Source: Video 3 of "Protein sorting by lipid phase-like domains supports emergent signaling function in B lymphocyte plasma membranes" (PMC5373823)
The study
The authors use two-color single-molecule localization microscopy in mouse B cells to ask how membrane proteins and lipid-anchored peptides are arranged around the B cell receptor (BCR) when it is clustered by an artificial antigen.

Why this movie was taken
It is one of the live-cell recordings, here pairing BCR with the kinase Lyn, a regulator of BCR activation. A live CH27 mouse B lymphoma cell is imaged by TIRF at the membrane facing the glass. Magenta: BCR, labelled with biotinylated anti-IgM f(Ab)1 carrying silicon rhodamine. Green: Lyn, expressed as an mEos3.2 fusion. Streptavidin is added at time 0 to crosslink the receptors. Each image is rebuilt from 100 camera frames (about 2 s); dots are localizations, and one molecule can be localized repeatedly while only some molecules are detected. The printed clock runs from -3.09 to 7.55 min. Single panel; scale bar 5 µm.

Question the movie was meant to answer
How are BCR and Lyn distributed and how do they move in the membrane before and after the receptors are crosslinked?

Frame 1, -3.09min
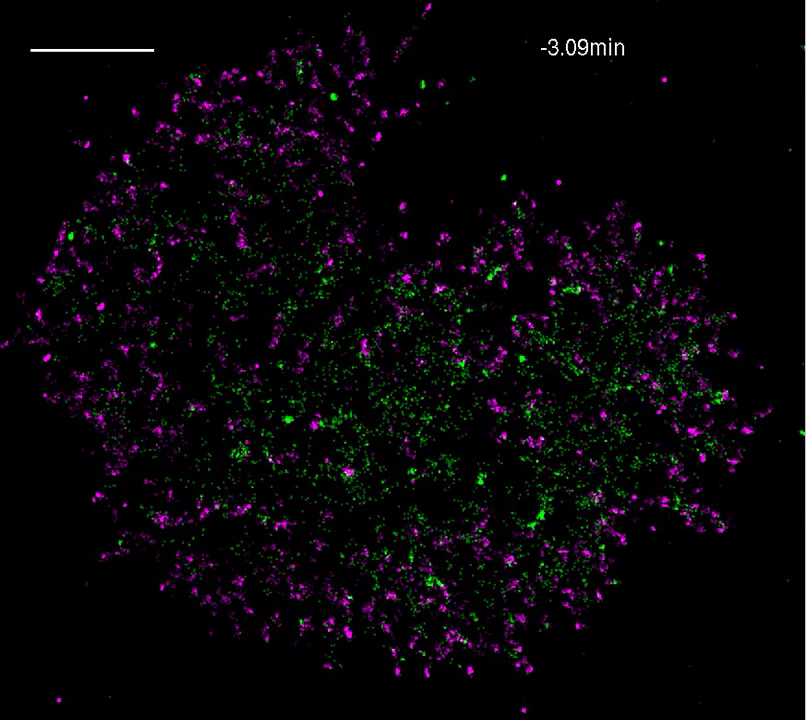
The B cell receptor (BCR) is surface IgM paired with Igα/Igβ, whose cytoplasmic ITAM tyrosines carry the signal. Lyn, a Src-family kinase held in the inner leaflet by myristate and palmitate, phosphorylates those tyrosines when receptors cluster, which recruits Syk. Lyn also feeds inhibitory pathways, for example through CD22. Streptavidin will bridge the biotinylated Fabs on the receptors, testing whether clustering alone changes receptor mobility and Lyn's distribution around it.

Three minutes before crosslinker, the receptors are dispersed over a broadly spread, lobed ventral membrane. BCR forms many small, loose patches, denser toward the ragged margin and along a thin process, probably a filopodium or retraction fibre. Lyn is mostly scattered as single dots, relatively more abundant in the interior, with a few compact spots and short streaks. The two intermingle but overlap only occasionally, so Lyn shows no obvious general concentration at resting receptors.

BCR patches need not be oligomers: one slow receptor localized repeatedly over 2 s would draw a similar patch, whereas Lyn's sparse dots could reflect faster diffusion or briefer fluorophore detection. Areas lacking both proteins are probably membrane lifted from the glass. A single frame cannot show mobility, so this is the spatial baseline.

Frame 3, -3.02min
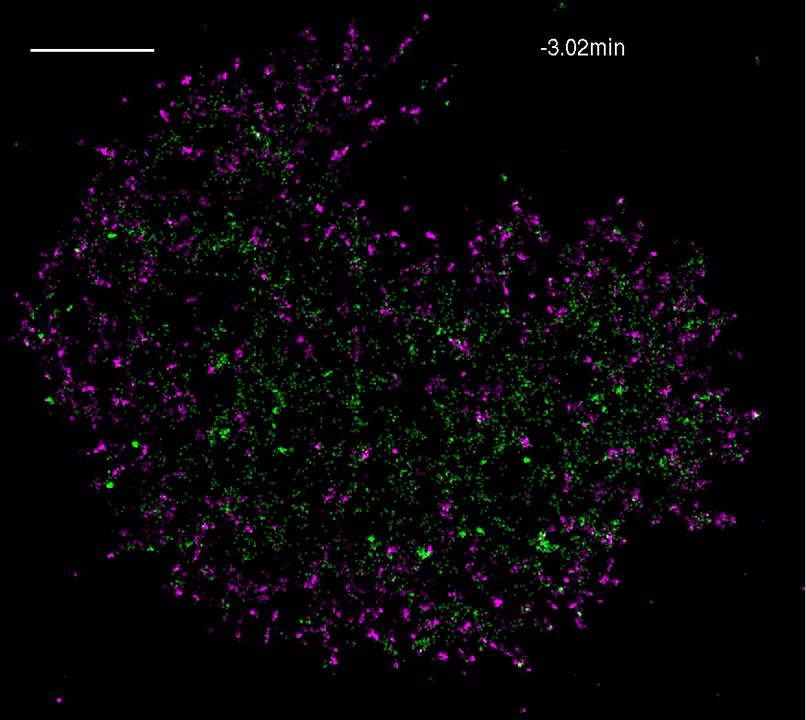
Unlinked receptors appear to be moving within a stable overall arrangement. Over about 4 s, most BCR patches fail to reappear in place and new ones form elsewhere, yet BCR stays denser toward the margin and Lyn more prominent in the interior. BCR-labelled spots on the glass outside the cell stay fixed, so stage drift does not explain this. Diffusion near 0.1 µm²/s, plausible for resting BCR, would carry a receptor roughly a micrometre in this time, though blinking and detection of different molecules must add to the turnover.

Lyn's single dots are completely reshuffled, as expected for a mobile lipid-anchored kinase. Two compact Lyn concentrations near the lower margin recur at every time point with shifts of about 1 µm. They may be slowly moving vesicles or membrane folds, but their identity across images is uncertain. BCR touches them only partly, and Lyn shows no general build-up at receptors. The thin process still carries BCR, in a changed pattern.

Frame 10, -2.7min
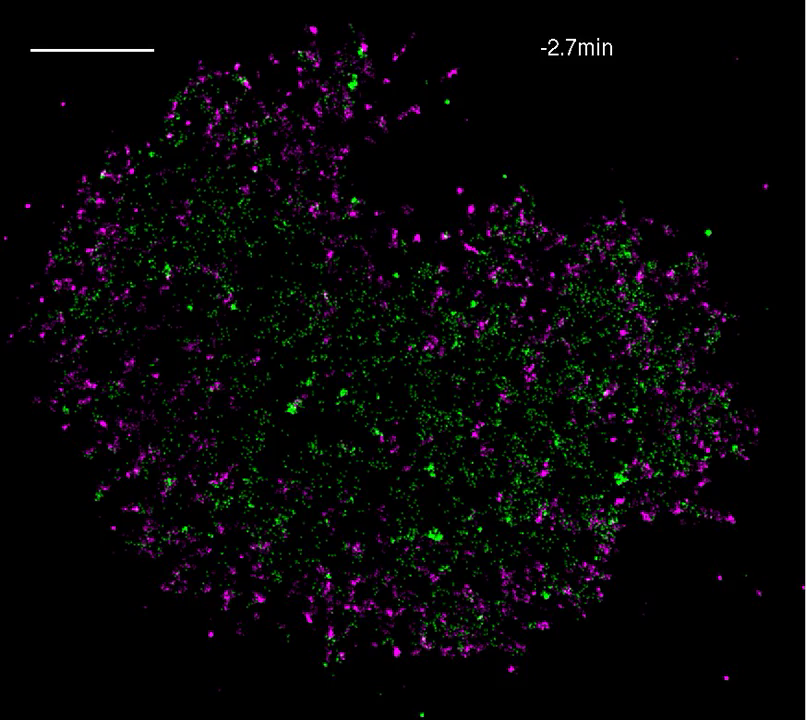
The receptors remain in their unlinked state, with no directed change over about 19 s. BCR patches turn over between successive 2 s images, while the lobed footprint, marginal BCR bias and BCR-bearing thin processes persist. This is what continual exchange of mobile receptors within a stable adhesion footprint would give, although blinking contributes too.

Lyn's dispersed dots also reshuffle, but some of its compact concentrations persist. One in the lower interior can be matched through every image, including the current one, with shifts of up to about 1 µm. A second, nearer the lower-right margin, is followed for about 9 s before its identity becomes uncertain, and others, including one now on the upper lobe, appear for fewer images. Their size of roughly half a micrometre and their wandering suggest Lyn-carrying vesicles or endosomes within the TIRF layer, or membrane folds. Repeated localization of briefly slowed Lyn could produce the smaller ones. Most lack substantial BCR, so they are unlikely to be receptor signalling sites, and Lyn still shows no sustained enrichment at BCR patches.

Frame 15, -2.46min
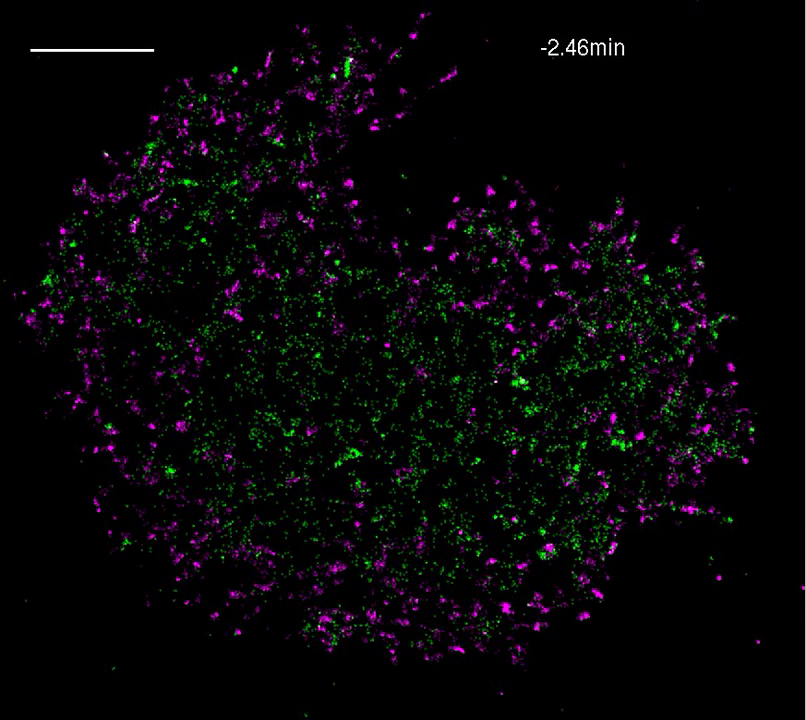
The receptors are still at rest, mobile within a stable footprint. Over these 14 s BCR patches keep turning over between images and stay denser toward the margin, with no coarsening or sustained Lyn gathering. BCR recurs at nearly the same place on a thin process beside the notch, probably because the narrow membrane confines receptors there.

Lyn's scattered dots reshuffle, while compact concentrations again persist. In the right half of the cell, one can be followed through the whole interval and another for about 8 s. Each changes outline and wanders by up to about 1 µm between images without a clear lasting direction. That looks more like Lyn-bearing vesicles or endosomes jostling near the membrane than repeated detection of single molecules, though moving membrane folds remain possible. On the upper lobe, Lyn recurs near one site in most images and is now drawn out into a short streak, overlapping BCR in the image before. A fold or the base of a process would hold it there, so this is probably not an object crossing in one image. BCR abuts these structures at times, but does not consistently fill them.

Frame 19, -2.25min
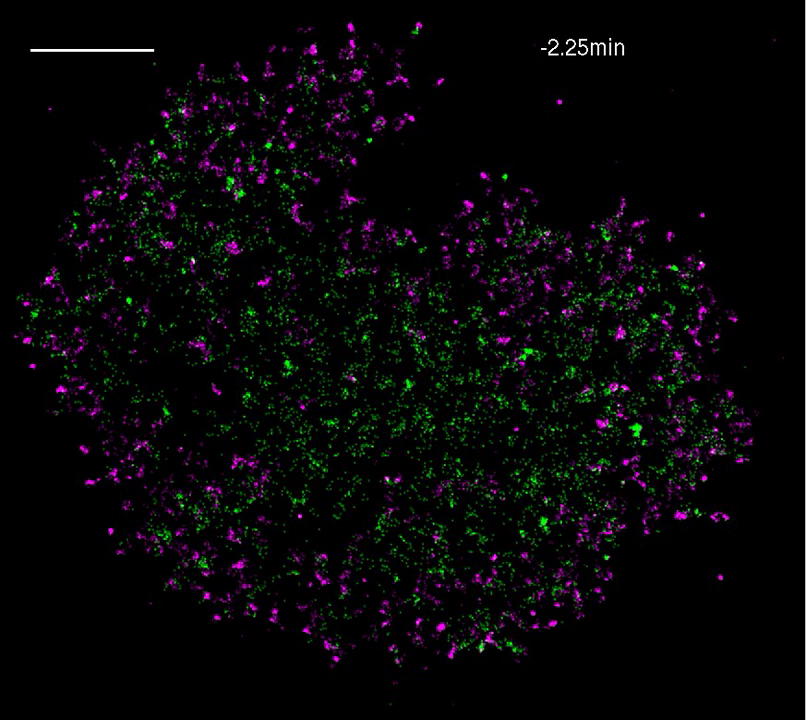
Before crosslinking, BCR and Lyn keep exchanging within the same adhesion footprint, with no directed change over these 13 s. BCR patches turn over between images yet stay denser toward the margin and do not coarsen, while Lyn shows no general gathering at them. BCR still recurs along the thin process beside the lower notch.

One compact Lyn concentration toward the right margin can be followed throughout, changing outline and wandering within about 1 µm. A second, nearer the cell centre, weakens midway and then reappears close by, though it may not be the same object. A Lyn-bearing vesicle or endosome jostling near the membrane and bobbing in the evanescent field would fit both, but blinking could also cause the dip.

On the upper lobe, Lyn stays at the same site until -2.29 min with some BCR overlap, then is lost in the current image, which fits a transient membrane fold or process base. Because it precedes streptavidin, this local overlap is not evidence of crosslinked signalling.

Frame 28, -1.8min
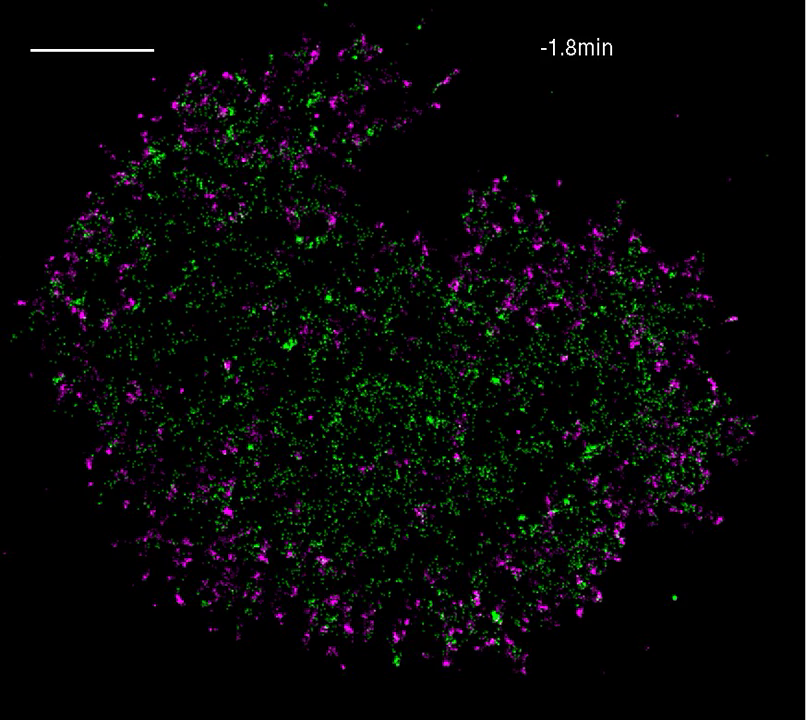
The receptors are still unlinked, and these 27 s show no directed reorganisation. BCR patches keep turning over without coarsening, the footprint and marginal BCR bias persist, and Lyn's dispersed pool shows no general gathering at receptors.

The compact Lyn concentration near the right margin appears more mobile than my earlier 1 µm estimate. If it is one object, it shifts about 2 µm toward the adjoining notch within 8 s, lingers there for about 10 s, partly abutting BCR, then moves a similar distance inward. Such stop-and-go travel would suit a Lyn-bearing endosome alternating between loose tethering and short transport runs. However, the two longest moves fall in gaps between images, so another vesicle could have taken its place. The BCR contact is passing and precedes streptavidin.

On the upper lobe, BCR and Lyn now both line a fine process projecting over the gap. They probably share its narrow membrane, so this proximity need not mean binding.

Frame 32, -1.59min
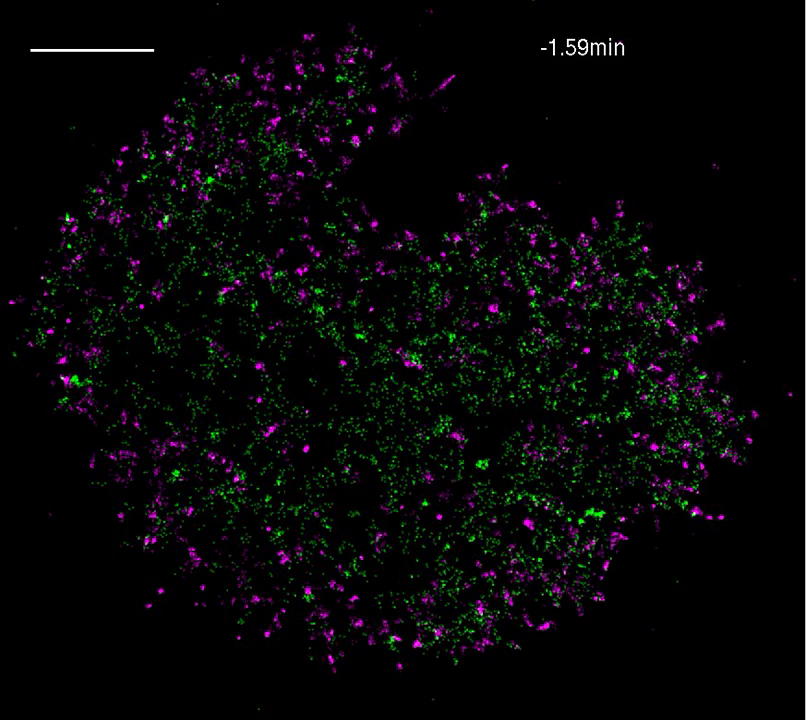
The receptors remain unlinked and mobile. Over these 13 s, BCR patches turn over without coarsening, keep their marginal bias, and gather no general Lyn around them.

The Lyn-bearing compartment in the right half stays put for about 4 s while its outline changes. It then reappears about 2 µm closer to the lower notch, across a 6 s gap, and lies there as an elongated body that changes orientation. This is on the same side of the cell as its earlier pause but roughly 2.5 µm from it, so it is a new resting place. One endosome or tubule moving between stops would fit, though a second vesicle or a membrane fold remains possible. BCR abuts it briefly, then is largely absent.

In the interior, a compact BCR patch can be loosely matched over the last 8 s, shifting by about 1 µm and then less, with Lyn partly overlapping at the end. That is compatible with a slow receptor or small oligomer and a chance encounter with Lyn. Resting receptors are dense enough, however, that a different one could often be matched at such distances.

BCR keeps marking the upper-lobe process while Lyn's detection there comes and goes, which supports shared membrane rather than stable binding.

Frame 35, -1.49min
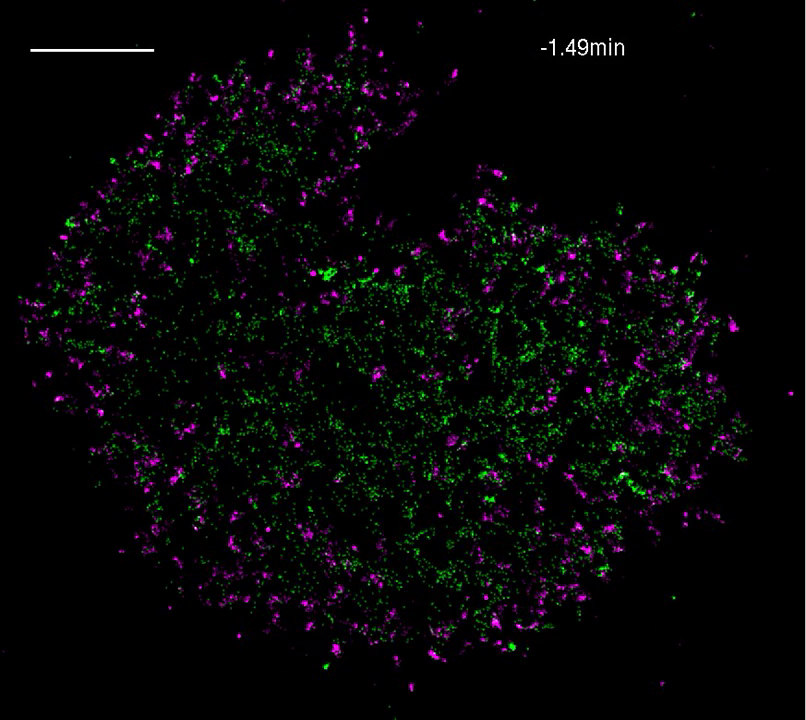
The receptors are still unlinked and mobile, and over these 6 s neither BCR coarsening nor a general gathering of Lyn appears. The interior BCR patch from the last note can be loosely matched through every image. It moves about 0.8, 0.6 and 0.5 µm, with no lasting direction. Steps this size suit a slowly diffusing receptor or small oligomer, but receptors are crowded enough that a neighbour could have been matched instead. Its partial Lyn overlap fluctuates and is slight by the end, which supports a passing encounter over stable binding.

The Lyn-bearing body near the lower-right margin fades, then reappears elongated about 1.5 µm farther along that margin and stays nearby for the last two images. One tubular endosome leaving and re-entering the TIRF layer would explain this, though the fade weakens its identity. Another compact Lyn concentration below the upper cleft recurs in three images, shifting less than 1 µm and largely lacking BCR. It is probably another vesicle or fold.

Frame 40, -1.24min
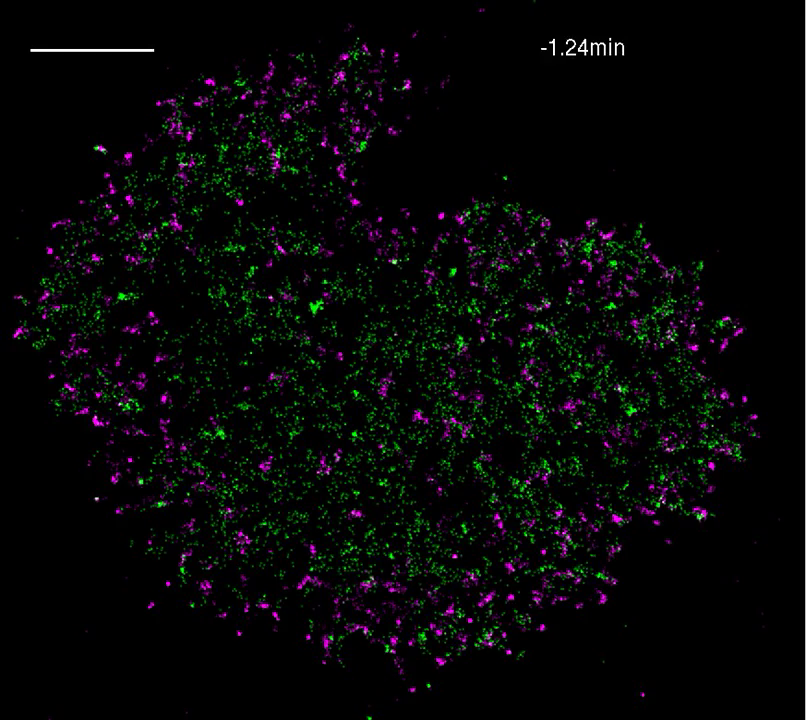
The receptors are still unlinked and mobile, and over these 15 s BCR neither coarsens nor draws a general gathering of Lyn. The interior BCR patch can no longer be followed reliably. A mobile receptor could have moved too far across the 6 s gap to be matched, or its label could have stopped being detected.

The compact Lyn concentration below the upper cleft is not evident midway, then recurs in the last three images, shifting only about 0.5 µm or less between them and still largely lacking BCR. A loosely tethered vesicle bobbing within the evanescent field would behave this way, though a second vesicle or membrane fold could have replaced it.

After the 6 s gap, Lyn appears about 2 µm farther out, at the right margin. It stays there for four images, becoming elongated in one and sometimes touching BCR, then weakens. This could be the earlier tubular compartment pausing again, but continuity is uncertain. Such local Lyn accumulations remain part of the resting baseline.

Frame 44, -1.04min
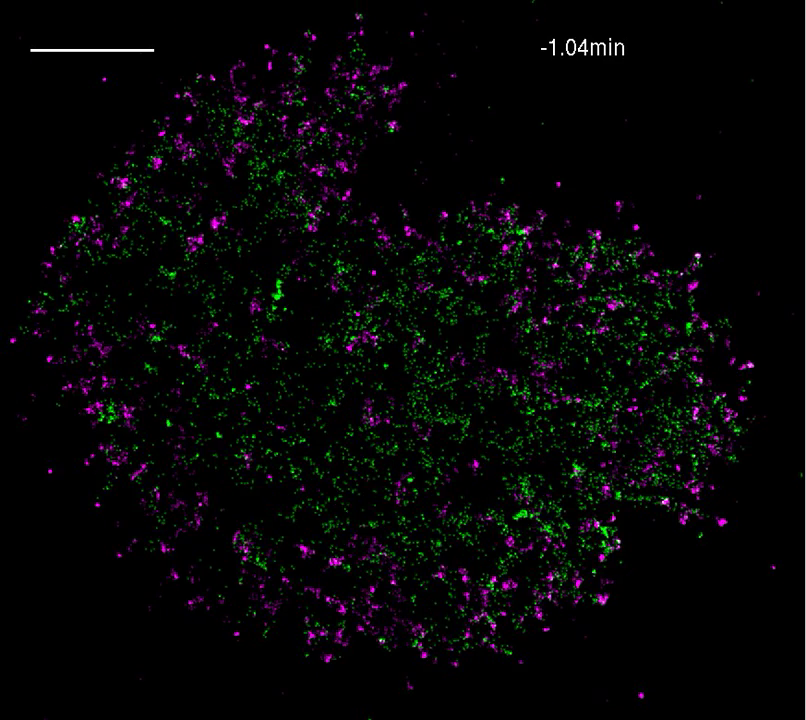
The receptors are still unlinked, and over these 12 s BCR patches keep turning over without coarsening or drawing a general gathering of Lyn.

The compact Lyn concentration below the upper cleft can now be matched through every image, including the current one. It drifts away from the cell centre in steps of about 1, 0.6 and 0.4 µm, then shifts about 1.3 µm toward the upper lobe as it elongates. It remains largely free of BCR. This mobility and change of shape weaken my suggestion of loose tethering and favour a tubulovesicular endosome, perhaps moving along cytoskeletal tracks, although a travelling membrane fold is not excluded.

A second Lyn accumulation appears near the lower-right margin and stays within about 1 µm for three images, with BCR touching one side late on. A weaker, elongated accumulation then lies about 1.5 µm farther inward, but others nearby make its identity uncertain. BCR contact there remains local and precedes crosslinking.

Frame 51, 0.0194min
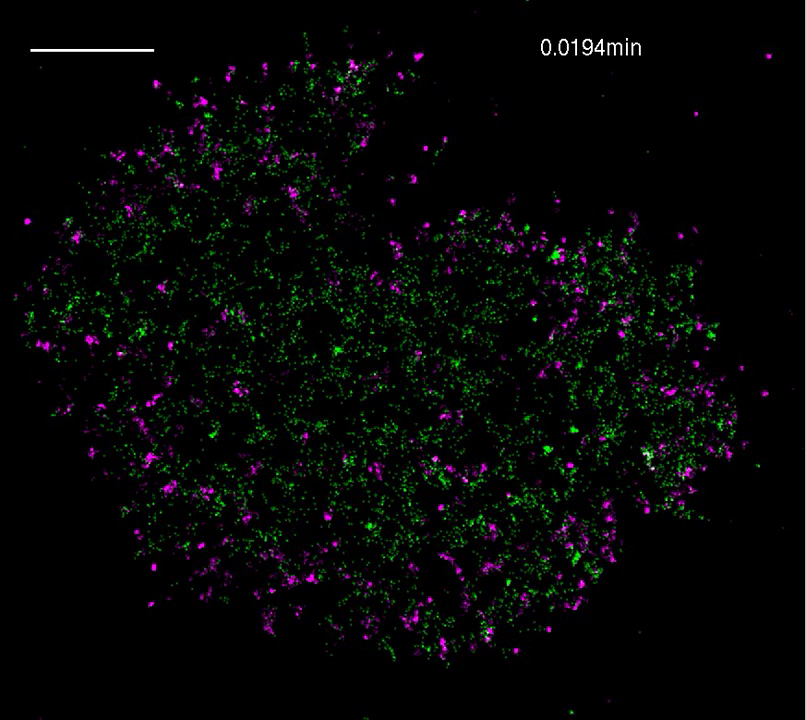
Streptavidin has only just been added: this image sits about 1 s after time 0, and 46 s after the one before it. BCR patches are sparser, about 220 against about 300 before the gap, but no tighter, with a radius near 0.1 µm in both. Crosslinking is therefore not yet visible. Streptavidin must still mix and reach receptors beneath the cell, and bleaching or fewer SiR detections after the pause would thin the pattern without slowing any receptor. Lyn remains largely dispersed, with one BCR overlap in the right lobe no more telling than those at rest.

Before the gap, a Lyn concentration near the lower-right margin stayed within roughly 0.6 µm for 17 s while changing outline, largely without BCR, which suggests a tethered endosome or persistent fold. The body below the upper cleft was last seen near its earlier position at -1 min. After one image without a clear match, a similar body lay about 2.5 µm away toward the opposite margin and then was lost, so its earlier heading toward the upper lobe was not sustained. Neither can be traced across the gap.

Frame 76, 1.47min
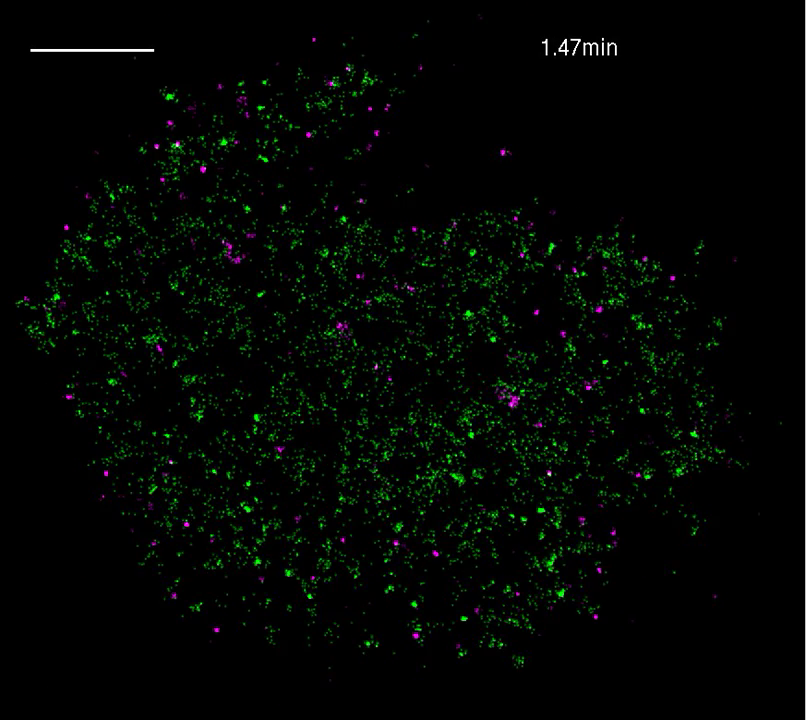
The receptors come to a near halt over this interval, probably because streptavidin links them. For the first 10 s BCR still moves as at rest, with only 9% of patches reappearing within 0.1 µm in the next image, 2 s later. That fraction rises to about 25% by 0.5–0.6 min and 43% near 1 min. Patch radius falls from 0.10 to 0.07 µm, no wider than label fixed to the glass. Drag on small oligomers and the cortical actin would give such slowing. Loose patches remain common until about 0.6 min, so linking is uneven, and no large clusters or cap have formed. BCR detections, already thinner at time 0, drop further from about 0.25 min, to about 80 patches by 1 min. Label on the glass outside the cell dwindles too, so the fall more likely reflects SiR than receptor loss.

Lyn's broad wandering concentrations become scarce, from about 4 to 1 per image. Its tight puncta rise from about 20 just after streptavidin to about 30 near 1 min and 42 now, against about 27 at rest, while its dispersed pool remains. Lyn may be held briefly at slowed sites, including undetected BCR. Few puncta overlap visible BCR and only about 5% recur in place after 2 s, so they are brief and general recruitment is not yet shown.

